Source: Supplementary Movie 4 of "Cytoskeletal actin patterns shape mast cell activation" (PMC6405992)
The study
The authors film cortical F-actin in live rat basophilic leukemia (RBL-2H3) cells, a mast cell model, as they are activated through their IgE receptors on coverglass coated with TNP-BSA and IgE.

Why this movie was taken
It is a tracking display made from an eTIRF-SIM recording of F-actin (Lifeact-citrine) at the basal membrane of an untreated cell, in a zoomed-in region, starting about 250 s after contact. It is not the raw fluorescence. Small bright actin structures, called actin patterns (vortices and asters), were located by hand and tracked. White marks the pattern positions at the current time. The coloured lines are the tracks of all patterns over the whole period, coloured by time from blue (0 s) to red (110 s); this track image is the same in every frame. Single panel, with a printed clock from 0 to 110 s. The supplement gives 1 s between frames; the matching figure legend gives a 0.1 Hz recording, so the original interval is unsure. Scale bar 1 µm.

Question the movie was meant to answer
How do the positions of the actin patterns change, if at all, over about two minutes?

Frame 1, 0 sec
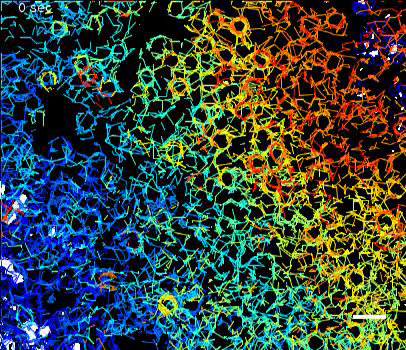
The system is the thin actin cortex beneath the attached membrane of a mast cell. TNP-BSA bound by IgE clusters FcεRI receptors, and their signalling drives spreading, cortical remodelling and secretion. Cortical F-actin turns over within seconds to tens of seconds as Arp2/3 and formins build it, myosin pulls on it and cofilin dismantles it. Vortices and asters are small self-organised arrangements of these filaments, reported here by Lifeact. In other work on RBL cells, cortical actin also assembles in travelling waves linked to Cdc42 and F-BAR proteins such as FBP17. The recording asks whether the patterns stay put, wander or shift together.

At time zero, about 250 s after contact, most of the cortex in view has no marked patterns. They cluster along one edge, with a smaller group at the opposite corner, so pattern formation is local. The whole-record tracks already show where patterns will appear: mostly early near the first cluster and progressively later across the cortex, toward the far corner. Individual tracks are mostly short, under about 1 µm in a field roughly 12 µm wide. This suggests that successive short-lived patterns form along an advancing zone, rather than single patterns crossing the cell. The far-corner group, with its own early tracks, is probably the tail of an earlier front.

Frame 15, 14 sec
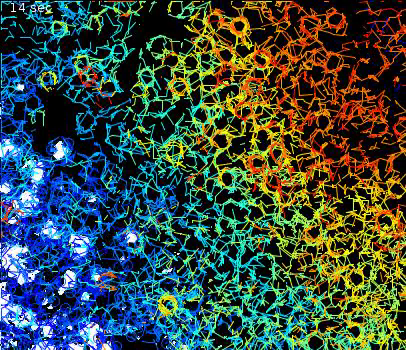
Pattern formation is spreading into fresh cortex by adding new sites rather than by carrying existing patterns forward. Patterns that reached only about 1.5 µm in from the first cluster's edge extend to roughly 4 µm by 8 s and are still there at 14 s. Several of the newcomers appear ahead of the older ones after about 5 s, then hold nearly the same place to 14 s. Older sites at the edge are still occupied, so the zone has widened and its rear has not yet cleared. A burst of scattered marks just ahead of the front starts at 10 s, peaks at 11 s and is mostly gone by 13 s, so I would not count it as a surge of assembly.

The far-corner group is gone by 3 s, consistent with the tail of an earlier front dissolving or leaving the field.

Probably an activator spreads ahead and switches on local actin nucleation, while filaments behind are later dismantled; neither is seen here. Cdc42 with FBP17 is one candidate, but those waves travel at about 1 µm/s in RBL cells (PMC5762918), whereas the front here averages only about 0.2 µm/s by the clock, and the uncertain frame interval makes even that speed provisional.

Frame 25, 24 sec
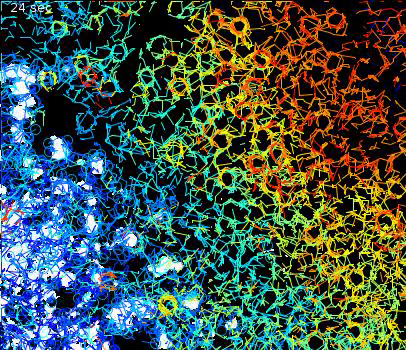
The actin cortex switches on pattern formation in fresh territory along its lower flank, while the cortex already recruited becomes more densely occupied. The lower flank jumps from about 3 µm to nearly 6 µm in from the original edge at 19 s, with a further site near 7 µm at 24 s. Over the same seconds the middle of the zone stays near 4 µm, where it has been since about 8 s, with just one site near 5 µm at 24 s. The advance is therefore local and halting, not a steady front. The upper flank is also late: a first site appears at 14 s, it fills from about 17 s and it reaches only about 1 µm in.

Individual patterns do not travel with the advance. A site that appears at 16 s, and others already present at 14 s, hold nearly the same place to 24 s while new ones form beyond them. That argues against bulk cortical flow and favours sequential local assembly, probably as an upstream activator spreads along the membrane.

The rear has filled in rather than cleared, so disassembly there either lags well behind assembly or is offset by new patterns. One pocket near the upper flank stays empty and carries almost no tracks, perhaps because the membrane there is poorly attached or the cortex unresponsive.

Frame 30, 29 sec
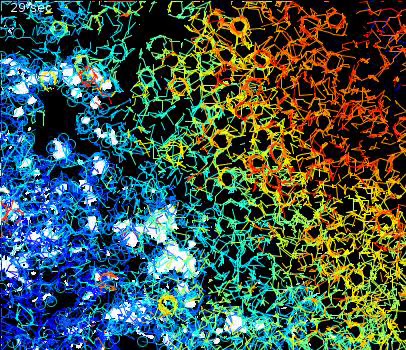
The cortex is now losing patterns at its rear while making them at the front, so the occupied zone is becoming a moving band. Much of the lower part of the original cluster thins out between 24 and 29 s, whereas new sites join at about 5 µm in from 27 s, and the lower flank holds patterns at about 7-7.5 µm. This updates the last note: the rear does clear, roughly 20-25 s by the clock after it was occupied.

Established sites just behind the front barely move as those behind them vanish, which again favours local assembly and disassembly over flow. Cofilin-driven severing and a delayed inhibitor of nucleation could explain the lag; neither is seen.

The upper flank catches up in a burst: after a slow start, sites appear past the empty pocket at 27 s, then down its far side by 28-29 s. The pocket stays empty, so activation probably spreads around it, although delayed independent initiation is possible.

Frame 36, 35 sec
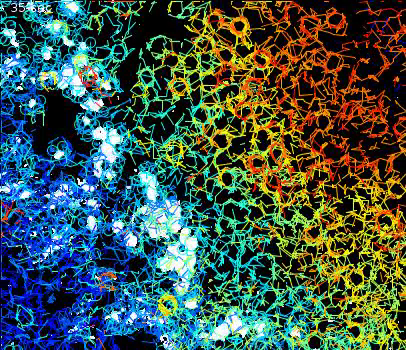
The cortex is now consolidating its pattern-forming zone into a narrow, nearly continuous arc. The gap between the upper and middle groups closes as sites fill in on the far side of the empty pocket from 31 s, then in the fresh cortex between the groups from about 33 s. From 31-32 s, patterns also spread sideways into the previously quiet upper corner. Behind the arc, the lower part of the original cluster is almost empty and the middle part is thinning.

The advance remains uneven: the middle front stays near 6 µm while its cortex becomes more crowded, and only the lower flank gains ground, to nearly 8 µm.

Several established sites hold their place throughout, so the arc forms by local addition and loss, not by patterns gathering together. Probably an activator spreads into rested cortex while recently active cortex stays temporarily refractory; the pause could reflect locally slower activation. Neither is seen here.

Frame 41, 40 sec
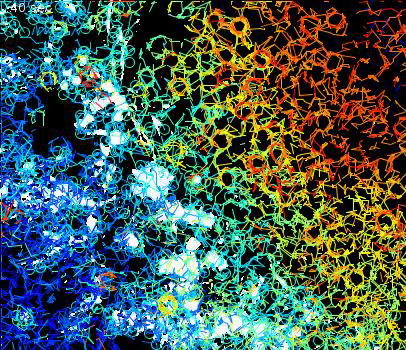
The cortex is advancing its pattern-forming zone again by replacing sites along the middle of the arc. Patterns thin on the older side of the middle cluster while fresh ones extend it forward to about 6.5 µm by 40 s, turning a compact group into separate forward strips. The patch above it keeps filling in, and the upper group adds sites on its fresh side from 38-39 s. Between them, the upper group's lower tip breaks up by 40 s, reopening the gap, so the continuous arc was only transient. The lower flank also extends, to about 9 µm.

Clearing behind remains patchy: isolated sites beside the empty pocket disappear, but others hold their position throughout. Pattern lifetime therefore varies locally, perhaps with the balance of continued nucleation against severing. This mosaic of gain and loss again argues against bulk flow; probably the activator spreads through cortex of uneven excitability. At 40 s thin streaks appear ahead of the upper group and scattered marks rise abruptly across the cleared rear; like the burst at 11 s, I would not count them as assembly.

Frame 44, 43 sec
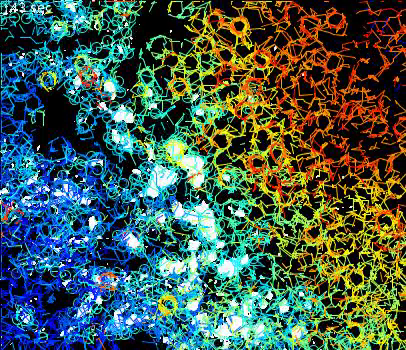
The cortex is pushing its pattern-forming zone into fresh territory in discrete steps, with old and new patches briefly coexisting. Ahead of the compact middle patch, a small site already present at 40 s is joined by a neighbour at 41 s. Both enlarge and a third fills in by 42-43 s, roughly 1 µm beyond the patch centre. The older patch stays in place but erodes from its rear, so it has not simply moved there. The strips below likewise lose rear sites while gaining ground to about 7 µm.

The upper group thins most on its side facing the empty pocket, and its first sparse forward sites appear at 42-43 s. Two isolated sites behind the middle front still hold their places.

Such near-neighbour recruitment fits an activator diffusing or feeding back along the membrane, followed by delayed disassembly; both are inferred. The thin streaks of 40 s and the scattered marks across the cleared rear peak at 42 s and are falling by 43 s. They are too fine and brief to show that recently active cortex is assembling patterns again.

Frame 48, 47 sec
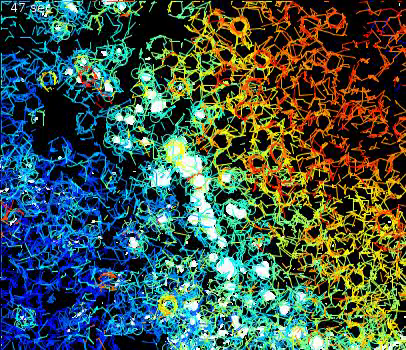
The cortex is joining its middle patches sideways into one strand while the next sites start ahead of it. Patterns fill the gap between the compact patch and the strip below at 44-45 s, then link down toward the lower patch, while the strip's rear arm disappears. Ahead of the strand, a small site already present at 43 s becomes a crowded pair by 45 s, and another group appears at 46-47 s, about 1 µm beyond the lower patch. This takes the middle front to nearly 8 µm. Above, fresh sites crowd in from 45 s as the older ones behind them break up.

Meanwhile the lower rear nearly empties, although a few isolated sites hold their places. The strand also stays put as new sites form, again favouring local recruitment over flow. Probably activation spreads sideways as well as forward, with slower inhibition or severing behind. Larger marked areas mean more crowded patterns, not necessarily more F-actin.

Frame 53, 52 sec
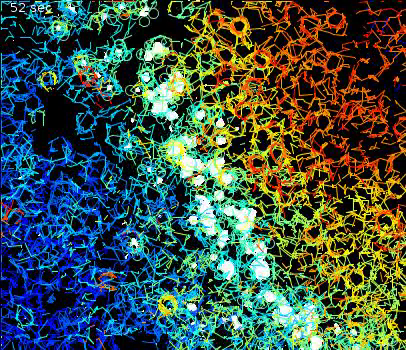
The cortex is turning the outlying patterns of 47 s into its next front row, while the strand behind them breaks up. From 50 s, the pair ahead of the strand gains neighbours and by 52 s extends as a crowded patch toward the sites below it. At 50 s, new patterns also bridge from the compact patch to its forward site. Meanwhile the strand opens just below that patch at 49 s, and the older rear patch beside it shrinks from 48 s and is almost gone by 52 s.

The upper group recruits a separate cluster from 49 s, fills in toward its fresh side and loses its rear sites, so it is catching up. The middle front stays near 8 µm: this is mainly infilling, not steady advance.

The compact patch and an isolated rear site hold their places, again arguing against flow. Probably scattered nucleation sites start first, then local positive feedback recruits neighbours before delayed inhibition or severing clears the rear; these steps are inferred.

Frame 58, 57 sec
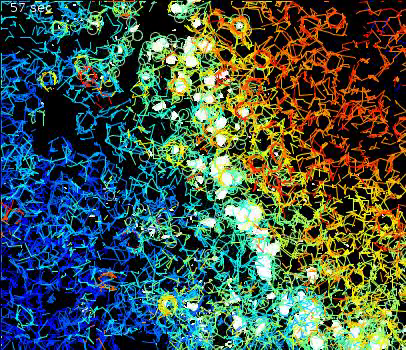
The cortex is clearing the back of its pattern-forming band while the upper part catches up, so the zone becomes a narrower, more even front. From 54 s new sites appear on the fresh side of the upper group. By 57 s they form a chain reaching about 7 µm and joining down toward the middle, while the older cluster behind breaks up. The middle front stays near 8 µm, and the lower flank recruits patterns to about 11 µm.

Behind the middle front, the strand that linked up at 44-45 s thins from 54 s and is a small remnant by 57 s, after only about 10 s of crowding by the clock. The earlier rear took 20-25 s, so clearance lag varies. The compact patch shrinks in place, and the long-lived isolated rear site dissolves around 54 s; both go without being carried forward.

This fits local assembly followed by delayed disassembly. Probably inhibition or severing catches up where the activator has already peaked, though neither is seen. The tiny scattered marks near the lost rear site are too sparse to call renewed assembly.

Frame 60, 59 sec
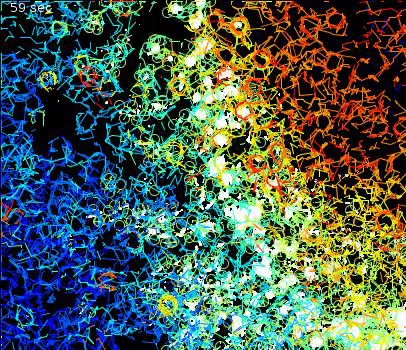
The cortex is starting its next forward row in the middle of the zone while the lower flank fills rapidly to the edge of the field. From the crowded middle row, patterns reach forward at 58 s, and by 59 s they fill a separate patch beyond it. Others appear above and below, taking the middle front from about 8 to 8.5-9 µm. The main patch of the older row stays in place as its lower link thins, again favouring recruitment of neighbours over flow. In the upper group, sites behind shrink or vanish while those on the fresh side crowd together. Along the lower flank, patterns crowd into a dense patch near 12 µm within about two seconds by the clock.

Probably activation that built up during the pause has crossed the threshold for nucleation in adjoining cortex, though no activator is seen.

Fine marks scattered across the lower cortex from 58 s, including the cleared rear, resemble the bursts at 11 s and 40-43 s, so I would not yet call them renewed assembly; they also make the exact front position uncertain.

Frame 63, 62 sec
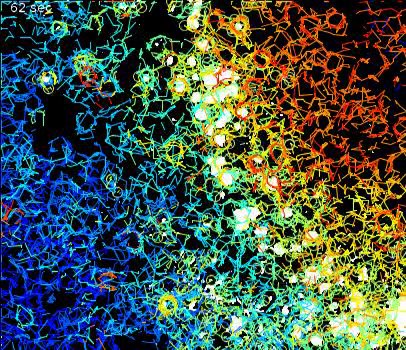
The cortex is moving its lower-middle front forward by dissolving one crowded row and filling in the next. The patch on the rear side of that row is intact at 60 s, shrinks in place at 61 s and is gone by 62 s. Over the same seconds a discrete site forms ahead of it, and patterns crowd together at about 9-10 µm. Nothing bridges the old and new patches as a moving structure, so turnover rather than flow again explains the shift.

The upper group mostly consolidates: its sites crowd together near 7 µm while stragglers behind them shrink or vanish. The main middle patch holds its place, so the front stays staggered. Probably local inhibition or severing crosses a threshold at different times in each patch.

The scattered fine marks of 59 s largely fade, supporting the decision not to count them as assembly. However, one site beside the empty pocket, far behind the front, is occupied from 60 to 62 s, so cleared cortex can probably form patterns again locally.

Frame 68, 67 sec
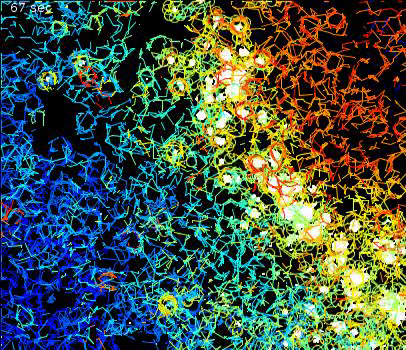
The cortex is repeating its seed-then-fill cycle in the middle of the front: scattered sites become the next crowded row, and the row behind then dissolves. Three separate sites already present ahead of the main middle patch at 62 s keep their places, gain neighbours from 64-65 s, and by 67 s form a dense diagonal chain at about 8-9.5 µm. The old patch, crowded since about 52 s, persists until 66 s and then breaks into small remnants. This overlap again favours recruitment followed by disassembly over flow, with a local lag of roughly 15 s.

Much of the lower rear also clears, and the dense lower-flank patch at the field edge, crowded since 59 s, loses about half its marked area by 67 s. New sites appear beyond the chain at about 10.5-11.5 µm. The upper group crowds toward its fresh side.

Far behind, the reoccupied site beside the empty pocket persists, and a neighbour is occupied from 63 s. The same focus held patterns at about 25-37 s, so this cortex has formed patterns twice at nearly one place, about 23 s apart by the clock. Some local nucleation or attachment site may favour it; it is not a second wave.

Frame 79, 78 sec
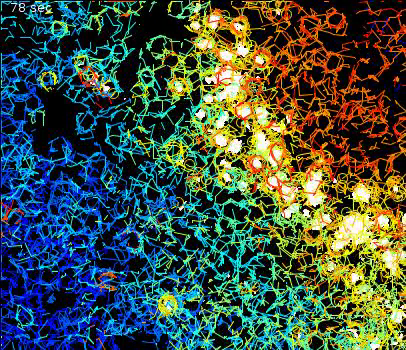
The cortex is closing its pattern-forming band into a narrow diagonal front, with forward seeds filling in before the row behind dissolves. The isolated site near 10.5 µm gains neighbours from 69 s and by 72 s is a crowded patch linked to its flanks. A small site ahead of the diagonal chain stays put, enlarges from 71 s and joins the chain at 74 s. By 78 s it is a separate dense patch, while the chain's rear patch, crowded since 67 s, is reduced to remnants. The next patch starts beyond it at 76 s.

The upper group hardly advances, but new sites between it and the chain narrow their gap from 74 s. Behind the front, much of the lower cortex clears, including the lower-flank patch at the field edge, mostly lost by 71 s.

Overlap of the old and new rows again favours local activation with delayed disassembly over flow; the signals remain inferred. Near the empty pocket, the twice-used focus empties after 71 s, just as another close by becomes occupied, so even these favoured sites turn over.

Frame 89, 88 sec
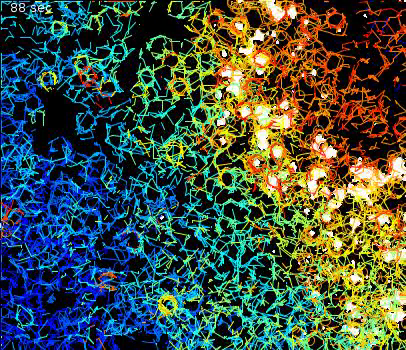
The cortex is handing its pattern-forming front over to the fresh territory toward the far corner, now along most of its length. The dense lower patch, crowded since 72 s, holds its place but shrinks from 83 s and is a remnant by 88 s. The site ahead of it enlarges at 83-85 s and links sideways to the middle row at 86 s. By 88 s it has become a crowded strip reaching the field edge. A separate pair also appears between 86 and 88 s, about 1 µm ahead of the middle patch, which stays put.

The upper group finally advances: sites enter along its upper edge from 83-85 s, reaching about 8.5 µm, while its older rear breaks up.

Roughly 10-15 s between local crowding and loss again fits delayed inhibition or severing, though neither is seen. Several foci in the middle survive as neighbours vanish, so disassembly is selective, perhaps sparing sites with sustained nucleation. Far behind, the sites beside the empty pocket and at the lower ring-shaped track are lost, so that reoccupation was temporary.

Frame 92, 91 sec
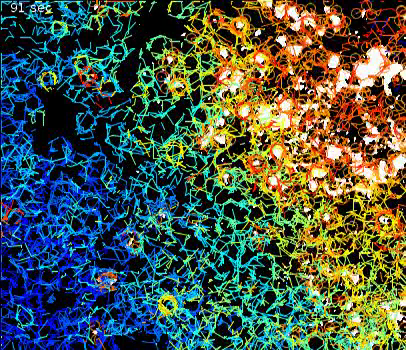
The cortex has started a separate dense patch of patterns in the far corner, well ahead of the front, rather than advancing row by row. A few small sites appear there at 89 s. At 90 s a dense patch fills in around them, about 2.5-3 µm beyond the middle and upper groups, and by 91 s patterns partly bridge back to it. Several middle sites hold their places meanwhile, so nothing flowed across; the jump far outpaces the overall shift of about 0.1 µm/s by the clock. Probably a separate focus fired, or activation was already near threshold there. Between the two groups most new marks are fine and scattered, like earlier bursts, so assembly in that gap remains uncertain.

The new patch lies close to the cortex that held the far-corner group at time zero and lost it by 3 s, so this cortex has probably recovered over some 85-90 s by the clock and responded again.

The lower flank loses sites sharply by 90 s. Far behind, several foci with ring-like tracks are sparsely occupied at 90-91 s, so reoccupation recurs.

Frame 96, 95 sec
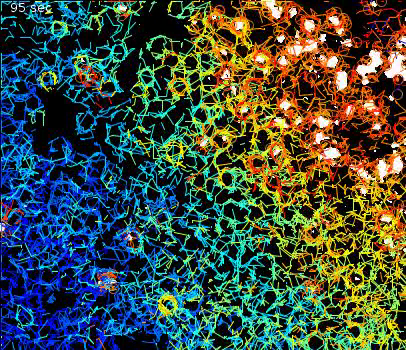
The cortex is now losing patterns faster than it makes them across the middle of the zone, leaving separate foci behind the far-corner patch. The crowded middle row erodes from 92 s and is a few remnants by 95 s, while sites below it dissolve and much of the lower flank empties. Ahead of it, patterns thicken into a short column at 93-94 s, then split into discrete sites by 95 s. New sites also fill the gap toward the far-corner patch at 93-94 s but shrink within about a second, so this infilling is weak.

The far-corner patch stays dense to 93 s, then breaks in two as its centre clears; its outer part still reaches the field edge. Several upper and middle foci hold their places as their neighbours vanish, which again argues against flow.

Probably delayed inhibition or severing now outweighs nucleation, sparing foci with sustained assembly. Most fine marks around the front at 91 s have gone, so they were not lasting assembly across that cortex.

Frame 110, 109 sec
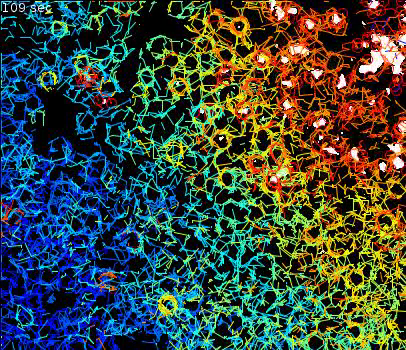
The cortex is finishing this wave: pattern formation is collapsing into the far corner while the band behind breaks into separate foci. The far-corner patch comes in pulses rather than steadily. It shrinks to about a quarter of its earlier marked area at 97 s, regrows at 98-101 s, shrinks again at 102-106 s, then fills at 107-109 s and extends farther into the corner. The refilled patches return to nearly the same places, so the dips are local turnover, not movement away. This cortex has now been at least partly occupied for nearly 20 s, which supports recovery since time zero.

The middle makes one last local burst: an established focus gains a crowd of neighbours at 102 s, which thins from about 104 s and is remnants by 109 s. The lower flank empties almost completely. Several upper and middle foci keep their places throughout, so the wave passes by turnover, not flow.

Far behind, a left-edge focus refills at 102 s and is lost by 107 s, and another appears beside the empty pocket. These isolated returns are not a second front. Probably most recently active cortex remains refractory, while a few sites retain their own nucleation; neither is seen.

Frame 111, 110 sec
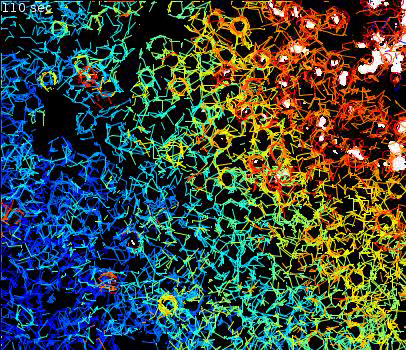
The cortex has not measurably changed state in this last second: pattern formation stays concentrated in the far corner, with separate foci behind it. The far-corner patch remains dense but opens slightly in its centre. Several upper and middle foci hold their places, and a few others gain or lose marks. The focus beside the empty pocket is already unoccupied, while another far behind is newly marked. Changes this brief fit isolated turnover at scattered sites, not a second front.

Over the whole record, the population of patterns shifted about 12 µm from one edge to the opposite corner, while individual sites that can be followed mostly ended within 0.2 µm of where they began. The cortex therefore passed on a state of assembly rather than moving its actin as a sheet. A spreading activator with delayed inhibition or filament dismantling is the likeliest cause, but the tracks show neither, and do not separate vortices from asters. Speeds remain provisional because of the uncertain frame interval. Whether the starting cortex recovers for a full second wave is not seen.

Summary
In an attached mast cell, the actin cortex forms small vortices and asters where filament nucleation outpaces disassembly. In this cell, that state passed across about 12 µm of basal cortex as a wave. At 0 s patterns clustered along one edge, with an apparent remnant of an earlier front in the opposite corner that was gone by 3 s. New sites arose in fresh cortex from 5 to 24 s, and the rear began clearing at 24-29 s. By 40-57 s the zone had become an uneven band, advancing in steps: scattered sites appeared ahead, neighbours filled in, and the row behind dissolved, commonly 10-25 s after crowding. At 89-91 s a dense patch appeared suddenly in the far corner; it shrank and refilled twice, and by 110 s patterns were concentrated there, with separate foci behind. Probably an activator spreads by local feedback, followed by inhibition or filament dismantling; none is seen. Arp2/3 is a likely nucleator: it co-localises with the patterns in this study's two-colour movies and supports vortices in HeLa cells (PMC5316839). The Cdc42/FBP17 waves of RBL cells are a weaker match, because they travel at about 1 µm/s (PMC5762918) and their actin persists when Arp2/3 is inhibited (PMC10985548).

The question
The movie answers this clearly for the population and partly for individual patterns. Where patterns form shifts directionally from one edge to the opposite corner, as the 0, 40, 57, 88 and 110 s frames show, averaging about 0.11 µm per frame. Sites that can be followed mostly end within 0.2 µm of where they began. New sites appear ahead while older ones remain, at 40-43, 62-67 and 86-88 s, so turnover explains the shift better than bulk flow. The fixed track image also runs from early to late across the field.

The clock is probably about ten times too fast a timescale. In this study's whole-cell movie, timed at 10 s per frame, bright patterns also shift about 0.1 µm per frame during cortical reassembly, whereas in a zoomed recording timed at 1 s the band shifts less than about 1 µm in 49 s. If so, the real speed is near 0.01 µm/s and the record lasts about 18 min; these are different recordings or regions, so this is not settled. Hand-picked positions without raw fluorescence cannot establish filament movement or mechanism, and dim patterns also occupy actin-sparse cortex in the raw zoomed movie, so unmarked cortex may not be pattern-free. One cell cannot show generality.

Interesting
1. Some foci outlast their neighbours, staying occupied for 35-45 s by the clock, and a few refill behind the front (60-78, 90-91, 102-110 s); one beside the empty pocket was used at 25-37 and again at 60-71 s. They may have sustained nucleation, perhaps at adhesions. Confidence is moderate for persistence and low for cause. Ring-like tracks mostly surround long-occupied foci, but may partly reflect marker display, because thin circles also surround current marks. Image raw Lifeact with paxillin and Arp2/3, then inhibit Arp2/3.

2. The front pauses and jumps, with seeds preceding filling (8-27, 43-52, 58-67, 89-91 s). Cortex may be unevenly excitable, or separate foci may fire. Confidence is fairly high for steps, low for mechanism. Image active Cdc42, FBP17 and myosin II with actin at a known interval, and trigger Cdc42 locally with light.

3. The far-corner cortex loses its patterns by 3 s, then forms them again from 89-90 s, suggesting a recovery time near 85-90 s by the clock. Confidence is moderate for the return and low for a refractory period, which needs longer recordings and local stimulation at varied delays.

